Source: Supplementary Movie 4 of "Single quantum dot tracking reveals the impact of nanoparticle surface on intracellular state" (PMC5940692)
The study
The authues deliver fluorescent quantum dots (QDs, emission 605 nm) with five different polymer coatings into cultured cells, then track individual spots and measure their movement and brightness. Delivery is by osmotic pinosome lysis: 10 min in hypertonic medium containing QDs, which induces pinocytosis, then 3 min in hypotonic medium intended to burst the pinosomes.

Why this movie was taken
It is one of a set with one movie per coating. A live Chinese hamster ovary (CHO) cell received QDs coated with polydentate polyethylene glycol (pPEG; near-neutral charge, about 7-12 nm across). Top panel: a still brightfield image with nuclear stain (Hoechst, blue), scale bar 10 µm. Bottom panel: the HILO fluorescence movie of the QDs (white) in one focal plane. Extracellular QDs are quenched with bromocresol green. Single QDs blink on and off; spot brightness is used to estimate QDs per spot. Cells were imaged within 45 min; acquisition was 19.6 frames per second, described as real time; no clock is printed, and many file frames appear duplicated.

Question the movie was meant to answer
How are QDs with this coating distributed inside the cell after delivery, how does each spot move, if at all, and how do spots differ in brightness?

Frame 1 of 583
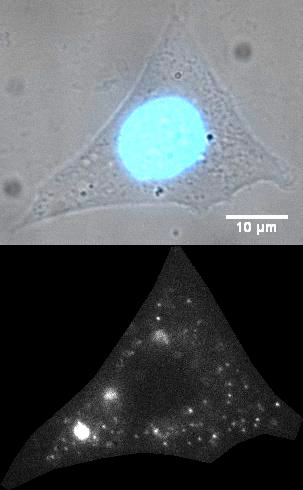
A spread CHO cell is holding quantum dots it took up minutes ago. Hypertonic medium drives such cells to engulf fluid in pinosomes; the hypotonic step should then swell and burst these vesicles, freeing QDs into a cytosol crowded with cytoskeleton and organelles. The movie tests how far that worked: a freed single QD should blink and diffuse, hindered by crowding, while QDs still in vesicles should stay grouped and either sit confined or ride motors along microtubules. The near-neutral pPEG coat is expected to limit sticking to proteins.

At this moment the QDs are scattered through the cytoplasm as dozens of small spots, densest below the nucleus and toward the right-hand protrusion. The region matching the Hoechst-stained nucleus is nearly empty, consistent with particles of 7-12 nm passing nuclear pores poorly. Brightness varies widely: many faint points could be one or a few QDs, whereas a saturated body in the left arm must hold many, probably in an unburst pinosome or endosome, or as an aggregate. Two hazy patches beside the nucleus may be similar clusters out of focus. The faint cytoplasmic haze could be fast-moving QDs, out-of-focus light or autofluorescence. One frame cannot show motion or blinking.

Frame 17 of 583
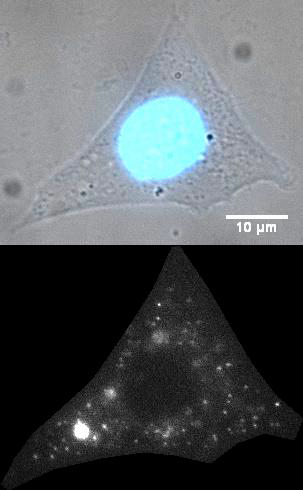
Two QD populations now separate by behaviour, over 0.8 seconds. The large body in the left arm and the two hazy patches beside the nucleus hold their places, as expected for many QDs held together in vesicles or aggregates. The patches' grain flickers but they never go dark, because many emitters average out their blinking.

The small spots are less stable. Below the nucleus, haze and faint spots shimmer from frame to frame, but at least three sites there keep their positions while their brightness varies, so part of the changing pattern is blinking of held QDs. In the upper arm, two neighbouring spots likewise stay put while varying independently, more like nearly immobile single QDs or small groups. One spot near the tip of the right protrusion stays put and bright, dark for only one frame. A few others, mostly in the right-hand cytoplasm, shift by roughly half a micrometre, so some QDs are moving, slowly.

An unhindered 10 nm particle in water would cover a few micrometres in one exposure, so the sharp spots are probably slowed by crowding, binding or enclosure, and any freely diffusing QDs would be smeared into haze. The nucleus still excludes QDs. No directed runs are evident.

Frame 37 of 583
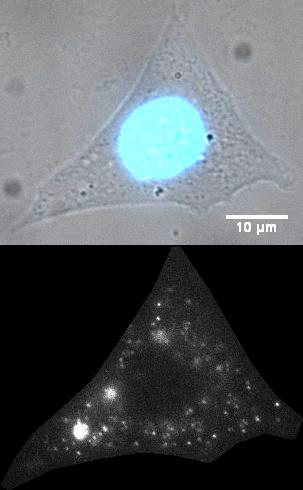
The small QDs behave as a mixture of mobile and nearly immobile particles, while the large QD stores stay in place. Below the nucleus, one bright site fades and goes dark while its neighbour about a micrometre away stays lit, so part of the turnover there is blinking rather than movement. In the right-hand cytoplasm, by contrast, one spot can be followed from frame to frame and shifts by about 0.7 micrometres in half a second, probably a slowly diffusing QD. The points flanking the large left-arm body also change; nothing shows that the body is releasing them.

Other QDs look held. Near the lower edge, one spot brightens and is seen repeatedly at one position with uneven intensity, as blinking would produce. The upper-arm pair and the right-protrusion spot also keep their sites, perhaps bound to cytoskeleton or confined in small vesicles. The patch left of the nucleus ends brighter, but it rose and fell on the way, so this is not QD accumulation. No directed transport or nuclear entry is visible.

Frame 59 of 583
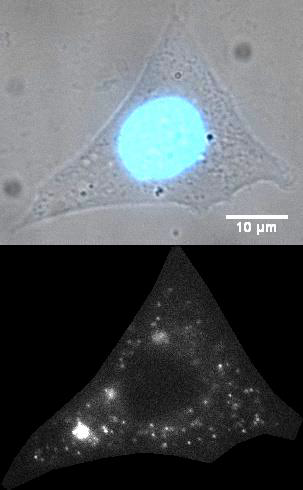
The small QDs are still a mixture of held blinkers and wanderers, now over 1.1 seconds. Beside the large left-arm body, on the side toward the nucleus, one bright spot stays lit and can be followed for nearly a second as it wanders back and forth over about 1.5 micrometres, so at least some small QDs really move. Its path turns repeatedly, as hindered diffusion would, rather than running like motor cargo.

In the upper arm, the lower spot of the pair fades first while the upper one stays bright, then dims at the end; neither shifts, so independent blinking of nearly immobile QDs fits better than drift out of focus. A spot near the lower edge also dims and returns at its own site.

The right-protrusion spot vanishes early and does not reappear, so it has either entered a long dark state or left its site or the focal plane, and its confinement is less certain.

Sharp spots end up near the left-arm tip, where only weak, blurred signals had come and gone, probably QDs entering the thin focal plane or switching on. The large body and both hazy patches stay put; the patch left of the nucleus dims again, supporting fluctuation rather than accumulation. The nucleus remains excluded and no directed run is seen.

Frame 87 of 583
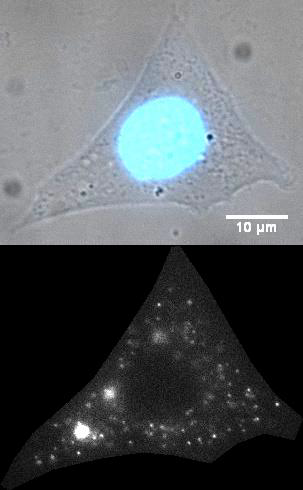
The held QDs now show themselves as blinkers, and the right-protrusion spot returns to its old place. It lights up soon after the interval starts, stays on through several samples, then blinks and is bright again at the end. Its earlier disappearance was therefore most likely a dark state, which restores the case for a QD bound or confined there. The upper-arm pair gives the same reading: first the lower spot is bright alone, then both, then mainly the upper one, with no visible shift in either. An anchored single QD or very small group would do this; the anchor itself is not visible.

The mobile fraction is visible beside them. Near the lower edge, an isolated QD lights up in clear cytoplasm and wanders over a few tenths of a micrometre, visible in nearly every frame, so its path is not a product of neighbours blinking. Above the nucleus on its right side, a small group sharpens briefly, then blurs, probably by crossing the focal plane.

The left patch brightens while the upper one dims and partly recovers, so no shared focus drift explains both. The nucleus stays excluded, and no directed run is seen.

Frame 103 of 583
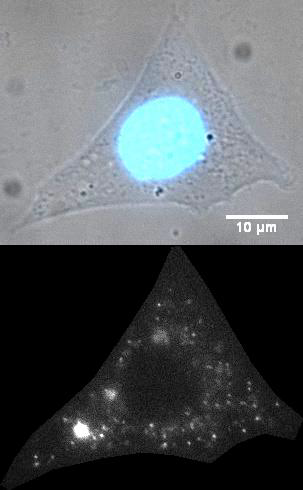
A held QD, or a very small group, shows clearly just right of the nucleus. From a diffuse cluster there, one spot sharpens, stays bright at the same position through several samples, then fades into haze. Diffusion should have shifted it within these 0.8 seconds, so it was probably bound or confined; its disappearance could be a dark state or escape from the thin focal plane.

Similar holding is visible near the lower edge: one spot persists throughout, varying in brightness. The upper-arm pair and the right-protrusion spot continue to blink in place.

Other QDs plainly move. The isolated one near the lower edge, which had only wandered, shifts about a micrometre toward the left arm in 0.4 seconds before it is lost, and another on the right side of the nucleus moves a similar distance. Such short displacements could be diffusion or a brief transported step. In the left-arm tip, QDs also change arrangement, consistent with the same mobile fraction.

The large body and both patches remain anchored. The left patch briefly brightens, then dims, which argues against net loading. No sustained directed run or nuclear entry appears.

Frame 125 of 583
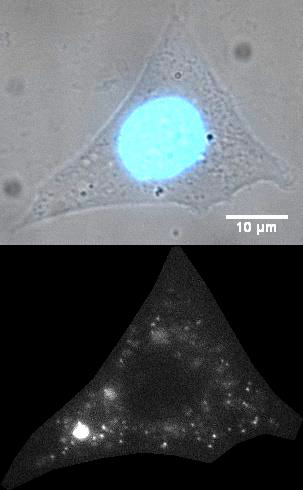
More of the small QDs now prove to be held at fixed sites, so some of the turnover I earlier put down to movement may be blinking. Just above the upper hazy patch, two QD sites about 1.3 micrometres apart take turns: first one shines, then both, then only the other, then both again. Because the two are sometimes lit together without shifting, two blinkers fit better than one particle hopping between sites. Two close spots beside the nucleus on its left also keep their places.

Higher in the upper arm, a bright spot stays on through about two thirds of the interval, then disappears within a few frames while a spot nearby remains. Such an abrupt loss suggests one QD, or very few, going dark, though escape from focus is possible.

Truly mobile QDs remain. Near the lower edge, toward the left arm, one isolated QD stays visible for the whole 1.1 seconds and wanders over about a micrometre along a folded path, as hindered diffusion would produce. The large body and both patches stay anchored, still without evident release, directed transport or nuclear entry.

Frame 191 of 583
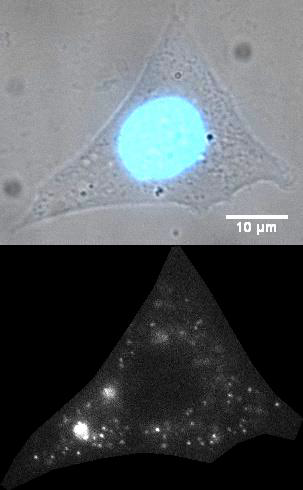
Held QDs outlast a longer window here, a little over three seconds, so a substantial part of the small population is probably bound or confined in the cytoplasm. High in the upper arm, a spot reappears where one was lost earlier, stays bright at one position through several samples, dims and goes dark. That favours a long dark state of one or very few QDs over escape from focus. The two sites above the upper patch again trade brightness without moving, and the pair left of the nucleus keeps its places.

The left-arm tip holds QDs too: one spot recurs at a fixed site there and a second, farther out, stays put once lit, so part of the turnover I saw there is blinking. Others move. Near the lower edge on the right, one QD stays visible for 1.4 seconds while it wanders over about 1.1 micrometres, and more than half of the spots that can be followed away from fixed sites shift by over half a micrometre, mostly in the right-hand cytoplasm.

The left patch ends bright while the upper one fades, again without displacement. No vesicle release, directed run or nuclear entry appears.

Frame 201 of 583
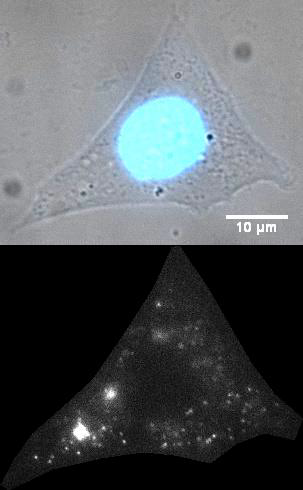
Below the nucleus, a site now behaves clearly as a held blinker. A bright spot there fades, goes dark and returns more than once at the same position within half a second. Repeated return to one site fits a bound or confined QD, or very few, better than diffusion through the focal plane. Farther right, toward the lower edge, another spot instead shifts by about a micrometre in the same half second, so held and mobile QDs lie within a few micrometres of each other.

The spot high in the upper arm brightens, goes dark and relights in place, while one in the left-arm tip stays on throughout.

A small bright projection on the edge of the large left-arm body drops out for two frames as the interval opens, then relights in the same place and remains. It is probably a neighbouring QD or small cluster blinking; because nothing moves away, it is not evidence of vesicle release. The left patch dips and recovers without displacement. No directed run or nuclear entry is visible.

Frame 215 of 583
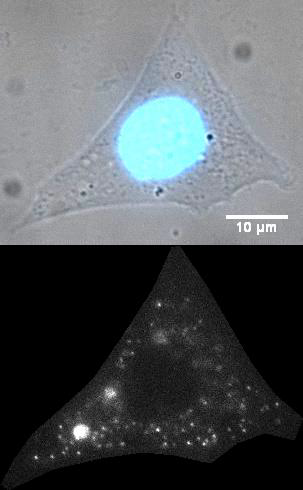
The small bright projection on the large left-arm body fades over the first half of this roughly 0.7-second interval, leaving the body rounded and apparently just as bright. That favours a separate neighbouring QD or small cluster going dark or leaving focus, rather than part of the body; no particle can be followed away from it, so vesicle release remains unsupported.

The cytoplasm also shows more holding. Two sites at the lower-right nuclear edge keep their positions for most of the interval, then the lower one fades while the other stays. A site below the nucleus lights up midway, dims and becomes bright again in place. The QD high in the upper arm shines throughout. These fit bound or confined blinkers. In the right-hand cytoplasm, a fainter QD does move, shifting by about 0.8 micrometres and partly back within half a second, as slow diffusion would.

The left patch again dips and recovers without displacement. The nucleus stays nearly empty, and no directed run is seen.

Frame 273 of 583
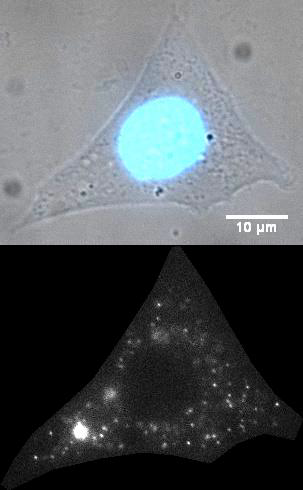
The held QDs keep their sites through this roughly three-second window, so retention in the cytoplasm continues to look stable while emission switches. The QD high in the upper arm dims, brightens, goes dark near the end and relights at the same position. The right-protrusion spot likewise almost disappears late and returns in place. Below the nucleus, a spot fades early and recovers for several samples, whereas one near the lower edge recurs with uneven brightness. The pair left of the nucleus weakens and returns.

Mobile QDs share the same cytoplasm. Beside the large body, on its outer side, one QD can be followed for 1.7 seconds as it wanders over about a micrometre without settling or running straight. On the right side of the nucleus, mostly hazy signals give way from about mid-window to several sharp spots; some relight at the same places, so switching on explains part of this, and a shared focus change is unlikely because spots elsewhere stay sharp throughout.

The large body's outline becomes irregular midway, rounds up and roughens again, consistent with nearby QDs fluctuating against it. No departing particle supports release, and neither directed transport nor nuclear entry is visible.

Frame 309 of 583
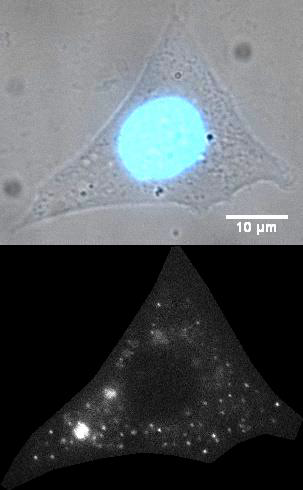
The small QDs still split into held and less settled particles over roughly two seconds. The upper-arm QD remains at its site throughout, dimming late and brightening again, while its lower neighbour brightens, almost disappears and returns faintly. Below the nucleus, a QD site lights up early and holds its position to the end with varying brightness. Both fit particles bound or confined while they blink.

The pair left of the nucleus dims and recovers unevenly but does not shift. Broad, faint discs light up beside it near the end, shaped like QDs lying above or below the thin focal plane. The pair stays sharp next to them, so these are most simply other QDs held at another depth and switching on. The right side of the nucleus returns mostly to haze, so its earlier sharp group was transient.

Near the lower edge on the right, one QD behaves differently: it stays lit for 1.6 seconds and wanders over nearly a micrometre, a slow, folded path typical of hindered diffusion. The large body roughens, then rounds up, and the left patch ends brighter; neither moves. Release, directed transport and nuclear entry remain unsupported.

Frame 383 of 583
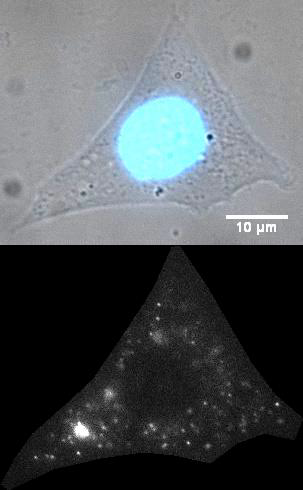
The held QDs keep their sites through a window of nearly four seconds, and fixed pairs show that some small QDs below the nucleus are long-term residents. Two neighbours there recur at nearly the same spacing in most samples, until the right one blurs away at the end. A site closer to the lower edge also persists. In the upper arm, both members of the pair blink: the top QD goes dark several times, for up to about half a second, and each time relights in place, while the one beneath brightens and dims independently and is brightest during one of those dark spells. A third, at the edge of the upper patch, flares midway and fades. These unsynchronised changes without displacement fit separate anchored blinkers, probably bound or confined.

The right-protrusion QD darkens midway and returns in place. Left of the nucleus, the sharp pair and the faint discs beside it recur at their own positions, supporting QDs held at different depths.

The left patch ends dimmer and the large body's outline keeps changing, but neither moves. Away from the fixed sites, more than half of the spots that can be followed wander by over half a micrometre, most of them in the lower-right cytoplasm, so slow movement continues beside the blinking. No release, directed run or nuclear entry appears.

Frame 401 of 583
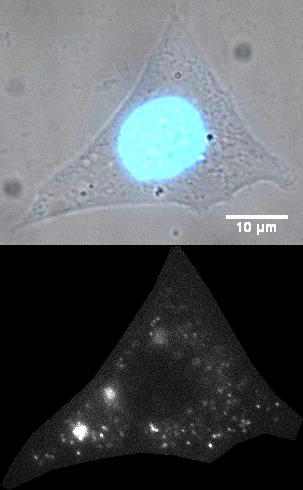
The held QDs keep switching at fixed sites over this 0.9-second interval, and one QD on the upper right side of the nucleus is clearly moving. It can be followed through consecutive frames, covering nearly a micrometre in half a second. A short streak that appears there in a single frame lies on its path, with a fixed neighbour lit just beyond its end before and after. The streak is therefore most likely this slowly wandering QD smeared by one step, perhaps joined by a nearby emitter, rather than a fast, freely diffusing particle, which would not remain in view.

In the upper arm, the top QD stays lit at its site, then disappears abruptly, probably into another dark state. The lower site dims, and faint neighbours appear beside it. A close group below the nucleus brightens into an elongated cluster, and a site near the lower-right edge lights, dims and returns in place.

One faint spot flashes within the nuclear outline; it could lie above or below the nucleus, so entry remains unsupported. The left patch ends brighter and more compact without moving, within its usual fluctuation, and the large body stays put without visible release.

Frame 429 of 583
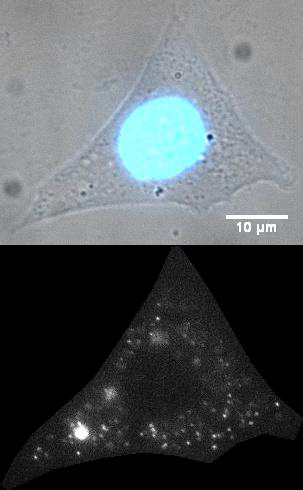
The held QDs keep switching on and off without leaving their sites over about 1.4 seconds or less, and the upper arm shows several emitters packed close together. The top QD relights, goes dark midway and returns weakly in place, supporting my reading of a dark state. Just beneath it, a short arc of spots gives way to mainly one and then re-forms more than once, as neighbouring blinkers held within about a micrometre would do. The elongated cluster below the nucleus likewise breaks into dimmer spots around the same place, so it was probably separate QDs lit together.

On the upper right nuclear edge, a blurred spot recurs in one position, probably a QD held outside focus. Farther right, a faint curved signal spreads into haze and vanishes, possibly a QD moving in depth, though several blinkers could mimic this.

The right-protrusion QD dims late and returns. The left patch ends dimmer without moving, and the large body shows no visible release.

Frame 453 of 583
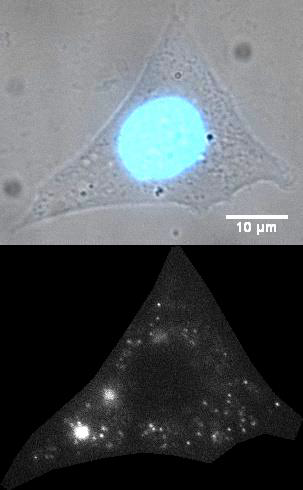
The cell still holds many QDs at fixed sites while their emission switches, now over 1.2 seconds or less. In the upper arm, the top QD flickers early and ends bright, whereas the one beneath stays bright for most of the interval and then fades; neither shifts, so a common focus change cannot explain it. Partway into the right-hand cytoplasm, another site lights midway and stays on in place. The right-protrusion QD dips once and recovers. All fit bound or confined blinkers, as does the group below the nucleus, whose members keep roughly their arrangement while varying in brightness.

To the right of the upper patch, haze gives way to several small sharp spots, probably QDs switching on or entering the focal plane. The blurred spot on the upper right nuclear edge fades away, so its holding was limited or it went dark.

The left patch dims, then ends brighter and more compact without moving, within its usual fluctuation. The large body stays put, and no release, directed run or nuclear entry appears.

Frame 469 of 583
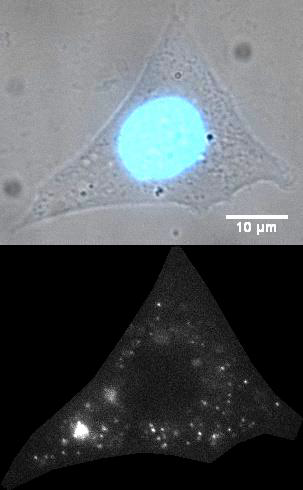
The cell keeps its held QDs in place over roughly 0.8 seconds or less, and one site at the upper right nuclear edge needs rereading. Its blurred spot, which I said might have lost its hold, is back in the same position and recurs in several samples, so a dark state of a QD held slightly out of focus is now more likely.

The top upper-arm QD disappears from one sample and relights in place, while the right-protrusion QD stays dark through several samples before returning to its site. Both fit bound or confined blinkers. The close group below the nucleus also keeps its arrangement as its members vary in brightness.

Right of the nucleus, a faint curved signal lasts one sample, possibly a mobile QD or several emitters. A sharp spot appears there only at the end.

The large body gains a pointed edge, probably from neighbouring QDs lighting up. Both patches end dimmer without moving. No release, directed run or nuclear entry is visible.

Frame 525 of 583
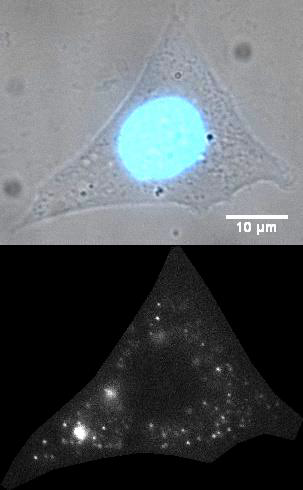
The cell goes on holding small QDs at fixed sites for nearly three seconds. In the upper arm, the top QD dims and goes dark for about half a second while the one beneath is bright; the top one then relights fully, and both keep their places, as independently blinking, bound or confined QDs would. In the left-arm tip, one QD stays lit at its site throughout. The right-protrusion QD is mostly dark but reappears briefly in place.

Right of the nucleus, a bright spot holds for most of the interval about 0.7 micrometres from the one that appeared at the last frame. The first is lost before the second brightens, so it is either a neighbouring emitter or the same QD after a short step.

Below the nucleus, one bright member of the close group goes dark for about a second and relights in place, so much of the group's apparent scattering is blinking. Beside the large body, a QD first blurred and then sharp wanders by about a micrometre in 1.6 seconds, probably crossing into the focal plane as it diffuses; its start in haze near the body does not show that it was released.

The left patch gains a compact core and the large body's outline shifts, within their earlier fluctuations. No directed run or nuclear entry appears.

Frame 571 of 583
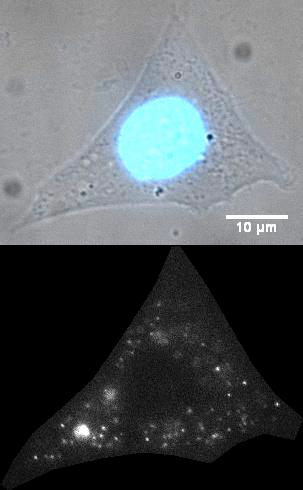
The cell is still holding its small QDs at fixed sites near the movie's end, over 2.3 seconds. In the upper arm, the pair trades roles: the lower QD dims and goes dark while the top one brightens and stays lit, then the top fades as the lower faintly returns, neither shifting. The right-protrusion QD, dark at first, relights midway at its old site. Near the lower-right edge, a long-lived site goes dark for most of the second half and relights in place.

Right of the nucleus, the spot I left open as a possible short step dims and brightens repeatedly at one position, so a separate, held emitter is now more likely. Below the nucleus, fainter spots still rearrange into haze.

The mobile fraction is plainest beside the large body, on its outer side, where a sharp QD wanders about a micrometre away and partly back, staying in focus for most of the interval. Slow, hindered diffusion fits this reversing path better than motor transport.

The large body briefly dims enough to look grainy, then becomes solid again, as many QDs fluctuating together in a vesicle or aggregate might. The left patch loses its compact core without moving. Release, directed transport and nuclear entry remain unsupported.

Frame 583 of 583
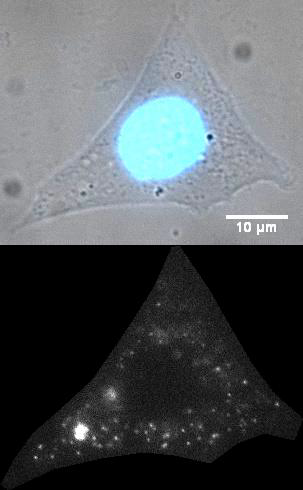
The cell ends the movie with the same division of its QD load: large stores that stay put, many small QDs switching at fixed sites, and a smaller number wandering between them. In these last 0.6 seconds, the top upper-arm QD brightens as the one beneath goes dark, then dims itself, and the right-protrusion QD drops out more than once and relights in place. Below the nucleus, haze sharpens into several spots; one near the lower edge recurs at its site. In the right-hand cytoplasm and beside the large body, a few QDs still shift by 0.7 to 0.9 micrometres, so mobility persists to the end.

The large body briefly grows a point that is lost by the end, with no particle seen leaving, so a neighbouring QD blinking or crossing focus remains likelier than release.

Overall, many small QDs are probably single or few, bound or confined in the cytoplasm, and a mobile share diffuses slowly among them. Spots outside vesicles and QDs held in small intact ones cannot be told apart here, so cytosolic delivery is plausible but unproven. Sustained directed runs and nuclear entry were never demonstrated.

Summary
Hypertonic medium makes the cell engulf QDs in pinosomes, and the hypotonic step is meant to burst these vesicles. Freed QDs should diffuse and blink singly, while trapped ones should stay grouped. All 583 frames differ, so at 19.6 frames per second the movie covers about 30 seconds. Throughout, the cell holds one very bright body in its left arm and two hazy patches beside the nucleus, probably vesicles or aggregates holding many QDs. None travels or visibly releases particles, but the upper patch loses about half its signal. Dozens of small spots occupy the cytoplasm. Roughly 70% of spot detections outside the large stores fall at about 90 fixed sites; most of these recur from the first seconds to the last, and they blink. The upper-arm and right-protrusion sites are the clearest. The remainder includes QDs that can be followed from frame to frame wandering over 0.5 to 2 µm, for example in frames 37-54, 68-94, 226-260 and 527-583. The nuclear region stays nearly empty.

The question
The movie answers this well for visible spots. Distribution: small spots are scattered through the cytoplasm, mostly around and below the nucleus, with a few large stores and almost none over the nucleus. Motion: held and mobile spots coexist. Almost all spots in the upper arm and along the left nuclear edge are held, about a quarter of those below the nucleus lie away from fixed sites, and about half of those in the right-hand cytoplasm do. Spots away from fixed sites spread by about 0.4 µm in a second, roughly 0.03 µm²/s. Measured the same way, such spots in the mPEG and pCOOH movies stay within about 0.2 µm, while pZW QDs move more. One cell per coating makes this a comparison of examples only. No sustained straight run was found; a few drifts of 1-1.5 µm in a second or two are too short to separate diffusion from brief transport. Brightness spans faint blinkers, probably one or a few QDs, to a saturated body; held and mobile spots are similarly bright, and QDs per spot were not counted. Cytosolic release is plausible but unproven.

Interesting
First, held and wandering QDs lie within micrometres of each other, and even the wanderers move roughly a thousand times more slowly than a free 10 nm particle in water. They may be small vesicles, weakly bound QDs or QDs caged by cytoskeleton; truly free QDs would be smeared into haze and missed, so the mobile share is a lower bound. In fission yeast, apparent diffusion of 40 nm particles also varies up to 400-fold [PMC10027447]. The coexistence is fairly certain, the cause unknown. Membrane and endosome markers, faster imaging, and actin or microtubule disruption would separate these.

Second, the upper patch falls to about half its signal above the surroundings, the left patch loses under a fifth, and small held sites hardly dim until the last few seconds, so uniform bleaching does not explain it. The patch dims at about the same place with little broadening. QDs may be leaving the focal plane, dispersing, or dimming within an acidifying vesicle. The loss is fairly certain, the mechanism a guess; volumetric imaging with a pH-sensitive vesicle dye would test it. The large body's saturated core also shrinks by about half, but saturation hides its true loss.

Third, the large stores show no transport. They may be too bulky, not yet recruiting motors, or affected by osmotic shock, but 30 seconds may be too short to tell. Confidence is low; minutes-long imaging with labelled microtubules, with and without shock, would test it.

